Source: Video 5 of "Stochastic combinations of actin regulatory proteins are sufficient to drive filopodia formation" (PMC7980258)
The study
The authors image tagged actin regulators in filopodia (thin, actin-filled cell protrusions) of living Drosophila embryos, and compare these with a cell-free system and mathematical modelling, to ask how the regulators work together.

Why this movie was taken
It is one of six embryo movies covering two proteins, Ena and Scar/WAVE, in three tissues. This one shows Ena in developing muscle cells (myotubes); the text says the myotubes imaged are lateral transverse myotubes as they target their attachment sites. Genotype: enaGFP, mef2-Gal4 UAS-CAAXCherry, stage 15, with no other treatment. Cyan is Ena, an actin regulator tagged with GFP at its own gene; magenta is a membrane marker expressed in the myotubes. Single panel; each frame is a maximum-intensity projection of a confocal z-stack. Frames are 15 s apart, 40 frames, so about 10 min; no clock is printed. Scale bar 10 µm. The paper does not label individual structures in the frames.

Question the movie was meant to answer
Where is Ena found relative to the myotube filopodia, and how do its signal and the filopodia behave over time?

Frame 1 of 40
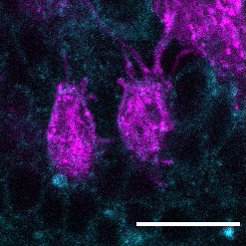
Two neighbouring myotubes, probably lateral transverse muscles, are sending out protrusions as they seek attachment sites. Each is a multinucleate muscle precursor made by myoblast fusion; in normal development its ends explore with filopodia, find epidermal tendon cells and then anchor. Filopodia are pushed out by bundled actin filaments growing at their tips. In other systems Ena binds the growing barbed ends, speeds actin addition and shields them from capping, so it often concentrates at filopodial tips. The movie asks whether it does so here, and whether its level follows extension and retraction.

The membrane marker shows both myotubes already polarised. Several processes rise from one end of each, while only a few short ones leave the flanks and opposite end. One myotube has a slender filopodium about 3 µm long; its neighbour has longer, thicker processes, some reaching toward a large, strongly labelled muscle mass, though a projection cannot prove contact.

Ena is patchy along the myotube edges and somewhat enriched at the protrusive end, with faint signal near the slender filopodium's tip. Because Ena is tagged at its own gene, surrounding cells also carry it, so bright spots lacking membrane marker probably belong to them. One frame cannot tell growing filopodia from retracting ones.

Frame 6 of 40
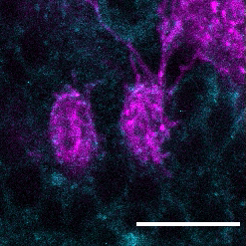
Both myotubes are remodelling their filopodia within tens of seconds, keeping some and withdrawing others, as expected of a cell sampling its surroundings. One myotube's slender filopodium shortens from about 3 µm to less than half that, while a thin, bent process with Ena along it appears on the shoulder beside it. Its neighbour answers with a faint filopodium of its own: it appears about 30 s in, slants out from the facing shoulder into the space between the cells and reaches roughly 3 µm. The neighbour's opposite end shows another filopodium, most extended about 30 s in, then pulled back at roughly 2 µm/min. Retraction at this pace probably means that rearward actin flow and filament disassembly outrun addition at the tip.

The neighbour's long processes toward the muscle mass persist. The thickest narrows near its base, and an arched one straightens before kinking, so attachment with changing tension is possible but unproven.

Ena remains patchy along the protrusive edges, with clear patches at the filopodial bases. The retracting rear filopodium carries little distinct Ena, consistent with Ena favouring growth, but the signal is too weak to show that Ena loss precedes retraction.

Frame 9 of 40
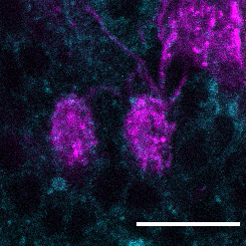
The left-hand myotube switches its search to a new filopodium. The bent process on its shoulder lengthens toward the neighbour, from roughly 2.5 to 3.5 µm over 30 s, then slows as its outer end droops, while the older slender filopodium beside it disappears. Steady advance at about 2 µm/min followed by a stall suggests that actin addition at the tip outran rearward flow and then lost that lead. The neighbour's slanting filopodium in the same gap hooks over and shrinks to a short process on its shoulder, so the two cells' filopodia approach without a lasting link.

The neighbour also withdraws its rear filopodium. Its kinked process straightens toward the muscle mass, then ends short of it with a visible gap, so any contact there was not yet stable, although a move out of the imaged depth could look similar. The thickest process persists.

Ena stays in a distinct patch at the shoulder of the neighbour's protrusive end and near the base of the shortened process. The growing filopodium shows no clear tip spot, so this interval does not tie its growth to tip Ena, but faint Ena could be missed.

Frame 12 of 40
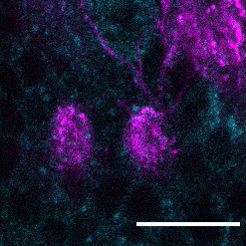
Both myotubes keep exchanging filopodia, but the longer processes mostly persist. The left-hand myotube's shoulder filopodium first reaches across most of the gap, nearly meeting the neighbour's shoulder, then dims abruptly within 15 s. A faint shaft of about 2 µm still points toward the neighbour at the end, so the filopodium has shortened but not gone; drift in depth probably contributes to the dimming. The neighbour now extends a short process from its facing shoulder and small projections from its outer flank.

The neighbour's kinked process regains about 1.5 µm in 15 s with a hooked end, closing much of the gap to the muscle mass, then straightens and fades. A thin arched process becomes continuous between the long forked process and the muscle mass, so either could own it. The thickest process is broadest at that mass and thins toward the myotube, so it may instead come from the muscle.

Ena persists at the neighbour's shoulder, beside the new short process, and overlaps the thick process. A lasting Ena patch near a new protrusion suggests a site favouring actin assembly, but no tip spot clearly tracks growth or loss.

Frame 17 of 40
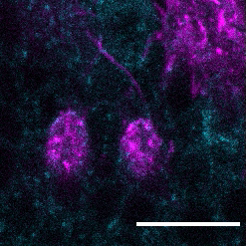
The neighbour's protrusive array becomes sparser while the muscle mass remains active. Its protrusive end rounds up and moves back about 1 µm, but most of that shift is shared by the surrounding tissue, so true withdrawal is small. Its kinked process fades, and its long process thins at the base until the link is no longer visible; movement out of the imaged depth could contribute. Its outer-flank projections lengthen for about 45 s, then mostly retract.

The arched process separates at its lower end but stays joined to the muscle mass, and the thick process recedes toward that mass, supporting a muscle origin for both. A new pointed protrusion forms nearby. The left-hand myotube's shoulder filopodium briefly arches right across to the neighbour's shoulder about 30 s in, then weakens to a trace without a visible lasting contact.

A faint side branch, about 3 µm long, appears on the long process and ends at an Ena spot. That spot was already there 45 s before the branch became visible, so the branch may be reaching an Ena-rich site on another cell, or its tip may have been marked before its shaft came into view. Ena also lies at the branch base and near the free ends of the arched and shortening thick processes, so tip Ena alone does not indicate growth. The shoulder patch persists off the retreating membrane before disappearing, so it may belong to another cell.

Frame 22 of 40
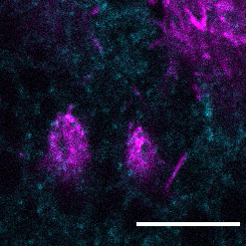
A new, unusually straight filopodium grows beyond the neighbour's outer flank while older processes are lost. A small membrane fragment there becomes a rod about 2 µm long, then nearly 4 µm within 15 s, before growth slows. Its leading end advances at roughly 5 µm/min, then about half that, probably as actin addition's lead over rearward flow narrows. Its base is not clearly joined to the neighbour in the imaged depth, so its owner is uncertain. Ena along the shaft barely exceeds its surroundings and forms no clear tip spot, so strong tip Ena does not visibly accompany this growth.

The long process's side branch keeps a length of about 3 µm with the Ena spot at its free end, so Ena here marks a tip, or a cell it touches, that is neither growing nor shrinking. The branch and the long process then break into fragments and fade, while the spot remains. Patchy loss suits movement out of depth as well as disassembly; the neighbour's visible outline also narrows. The left-hand myotube's shoulder filopodium is last seen midway, and its end sharpens into a short filopodium.

The muscle's arched process curls and shortens, with Ena briefly at its free end, again pairing tip Ena with retraction. The persistent Ena strip nearby lacks membrane marker and probably belongs to another cell.

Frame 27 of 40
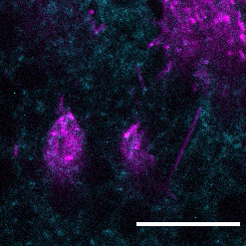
The straight filopodium beyond the neighbour's outer flank keeps growing, so its earlier slowing was temporary. It doubles from about 4 to 8 µm in 75 s while its visible base stays nearly fixed, which means the outer end is advancing and the whole filopodium is not sliding. The tip advances at about 4 µm/min, peaks near 6 µm/min in the second 15 s, then slows to about 3 µm/min. Its thin, straight shaft suggests a stiff actin bundle assembling at the tip. Blurred membrane signal links its base toward the neighbour's rear end in a few frames, so the neighbour is its likeliest owner, reaching it just outside the sharp depth. By the end a second, fainter process about 1 µm long leaves the same base at an angle. Ena shows no distinct tip spot through most of this growth; signal beside the tip late on coincides with the membrane-negative Ena strip, so it probably belongs to the adjacent cell.

The left-hand myotube's end filopodium shortens, then regrows to about 1.5 µm. Ena is patchy in the cell end beneath it around the shortest stage, compatible with local restarting of assembly but not proof of it. The neighbour's end tapers to a brief point. Above it, a detached process segment reappears with Ena at its lower end, though its tip cannot be identified.

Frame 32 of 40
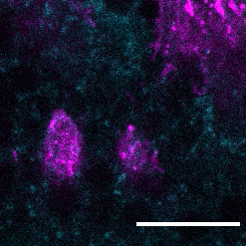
The straight filopodium switches from growth to collapse and is gone within 45 s. Its tip pulls back at roughly 4 µm/min, then about 6 µm/min, leaving a visible shaft of about 4 µm that vanishes in the next 15 s. The tip retraction fits actin disassembly and rearward flow overtaking assembly. However, the base fades too and the final loss is very abrupt, so the shaft probably also left the imaged depth. Meanwhile the second process at the same base lengthens from about 1 to over 2 µm in a different direction, then fades as well, so the protrusion site outlives its long filopodium for a while and redirects the search. The Ena strip beside the former tip remains, strengthening the view that this signal belongs to another cell.

The left-hand myotube's end filopodium shortens into a blunt stub and is absorbed into a rounded end. The neighbour's end draws into a membrane-rich knob, while its outer flank extends a blunt lobe that becomes a thin, pointed projection with Ena near its base. The muscle mass sends out straight and hooked processes. Search activity therefore shifts between sites, and Ena remains patchy without a tip spot that predicts growth or collapse.

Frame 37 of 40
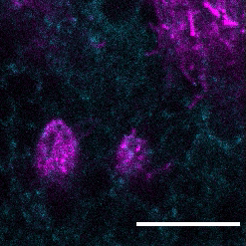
The neighbour restarts protrusion at two sites, so its membrane-rich knob was a pause, not an end point. The knob extends within 15 s into a slanted rod about 1.5 µm long, shortens, thickens and extends again, then shrinks to a thin stub. Repeated growth from one place suggests that the actin-assembly site outlasts each filopodium; Ena patches just below it fit that idea, while the rod itself carries little distinct Ena.

The outer-flank projection first blunts. A slender process then reaches out at roughly 7 µm/min, before its tip draws back about 1 µm in the next 15 s. Its bright outer end is membrane marker without matching Ena.

The left-hand myotube's end rounds up; it also moves back about 1 µm, but the surrounding tissue makes most of that shift too, so little is true withdrawal. A very faint filopodium recurs on its facing shoulder. The muscle's hooked process straightens into a spike that advances about 2 µm in 45 s, then slips back slightly, with at most a faint Ena spot at its tip at full extension.

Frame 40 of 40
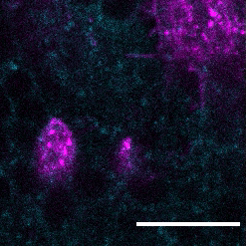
The muscle mass becomes the most visible searcher as the neighbour's protrusions fade. A side filopodium on the muscle straightens and grows from about 1 to 3 µm, with its tip speeding up from about 1-2 to 5 µm/min in the last 15 s, so actin assembly probably pulled ahead of rearward flow. Faint Ena lies along this shaft without a lasting tip spot. The muscle's lower process loses most of its hook, leaving a straighter shaft.

The neighbour's outer-flank process first resumes growth, so its retraction was temporary: its tip advances more than 2 µm in 30 s, making a thin filopodium about 5 µm long that points toward the membrane-negative Ena strip. It then breaks into faint fragments. The terminal stub shrinks into a bright membrane knob, with Ena mostly below it. Because the whole cell end narrows too, movement out of depth probably contributes. The left-hand myotube's end becomes more pointed, with Ena briefly at its apex.

Over ten minutes, Ena is patchy near protrusive edges and bases, sometimes along shafts and at a few process ends, but tip Ena does not reliably predict growth or retraction here; weak signal could hide a relationship.

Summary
Myotubes search for attachment sites by building and dismantling filopodia. A filopodium's length depends on actin addition at its tip versus rearward flow and disassembly, with Ena, in other systems, promoting addition (PMC3992947). At 0 min, both myotubes carry filopodia mainly at one end. By 2 min, the left-hand cell loses its slender filopodium while a shoulder filopodium lengthens toward its neighbour; it weakens after 2.25 min, spans the gap faintly at 3.25 min and is last seen at 4.5 min. From about 3 to 5 min, the neighbour loses much of its array, and some processes prove more likely to belong to the nearby muscle mass. A straight filopodium, probably the neighbour's, reaches about 4 µm by 5.25 min and 8 µm by 6.5 min, then is gone by 7.25 min, while a second process briefly grows from its base. The neighbour restarts protrusion around 8–9 min, sending an outer-flank filopodium to about 5 µm by 9.5 min, and the muscle mass extends new filopodia to the end, 9.75 min. The surrounding tissue shifts about 4 µm with the cells, and both myotubes' visible outlines shrink, the neighbour's most, so some losses probably reflect movement out of the imaged depth. No stable attachment is demonstrated.

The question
The movie answers this partly. Ena is patchy at myotube edges, near some filopodial bases (frames 6, 9, 17) and along some shafts (frame 40). Apparent tip signal is occasional: near the slender filopodium in frame 1, at the end of a side branch that neither grows nor shrinks (frames 16–20), and at free ends of muscle processes, including shortening ones (frames 17–22). The straight filopodium grows without a clear tip spot (frames 22–27). Filopodia change within 15–45 s, but Ena does not reliably predict growth or retraction. That fits frog growth cones, where only a subset of filopodia extend in step with tip Ena (PMC5626553). In the companion movie of epidermal leading-edge cells, tagged Ena clearly marks filopodial tips, so the tag can report tip Ena, though imaging conditions may differ. Weak signal, projection, depth changes and Ena in surrounding cells mean a tip relationship could be missed here, so this is not evidence that Ena is absent or unnecessary.

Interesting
1. Filopodial ends meet Ena sites that lack the membrane marker. The side branch ends at an Ena spot present before the branch appears and after it fades (frames 13–23). The straight filopodium's tip lies beside an Ena strip shortly before collapse, and muscle processes end near it (frames 22, 27, 32). These sites may belong to tendon or other epidermal cells that guide or repel filopodia; alternatively, the spot is the branch's own tip. Confidence is moderate for the spot's persistence, low for its owner. Co-label tendon cells, image in three dimensions, and tag Ena only in muscle.

2. Protrusions recur from the same places: the neighbour's end (frames 32–37, with Ena patches below), the straight filopodium's base, which sends out a second process (frames 27–31), and the left-hand cell's shoulder. An assembly site may outlast each filopodium. Confidence is moderate for repeated growth, low for Ena's role. Image actin with Ena at 1–2 s intervals, then acutely sequester Ena.

3. The straight filopodium doubles from a nearly fixed base, linked only by blurred signal to the neighbour's rear (frames 22–27). Strong tip Ena may not be needed for fast growth, or another regulator may act; in fly cell culture the formin Dia drives longer, more stable filopodia than Ena (PMC3992947). Confidence is moderate for growth, low for mechanism. Use single-cell membrane labelling, deeper stacks, and brighter Ena tagging alongside Dia.

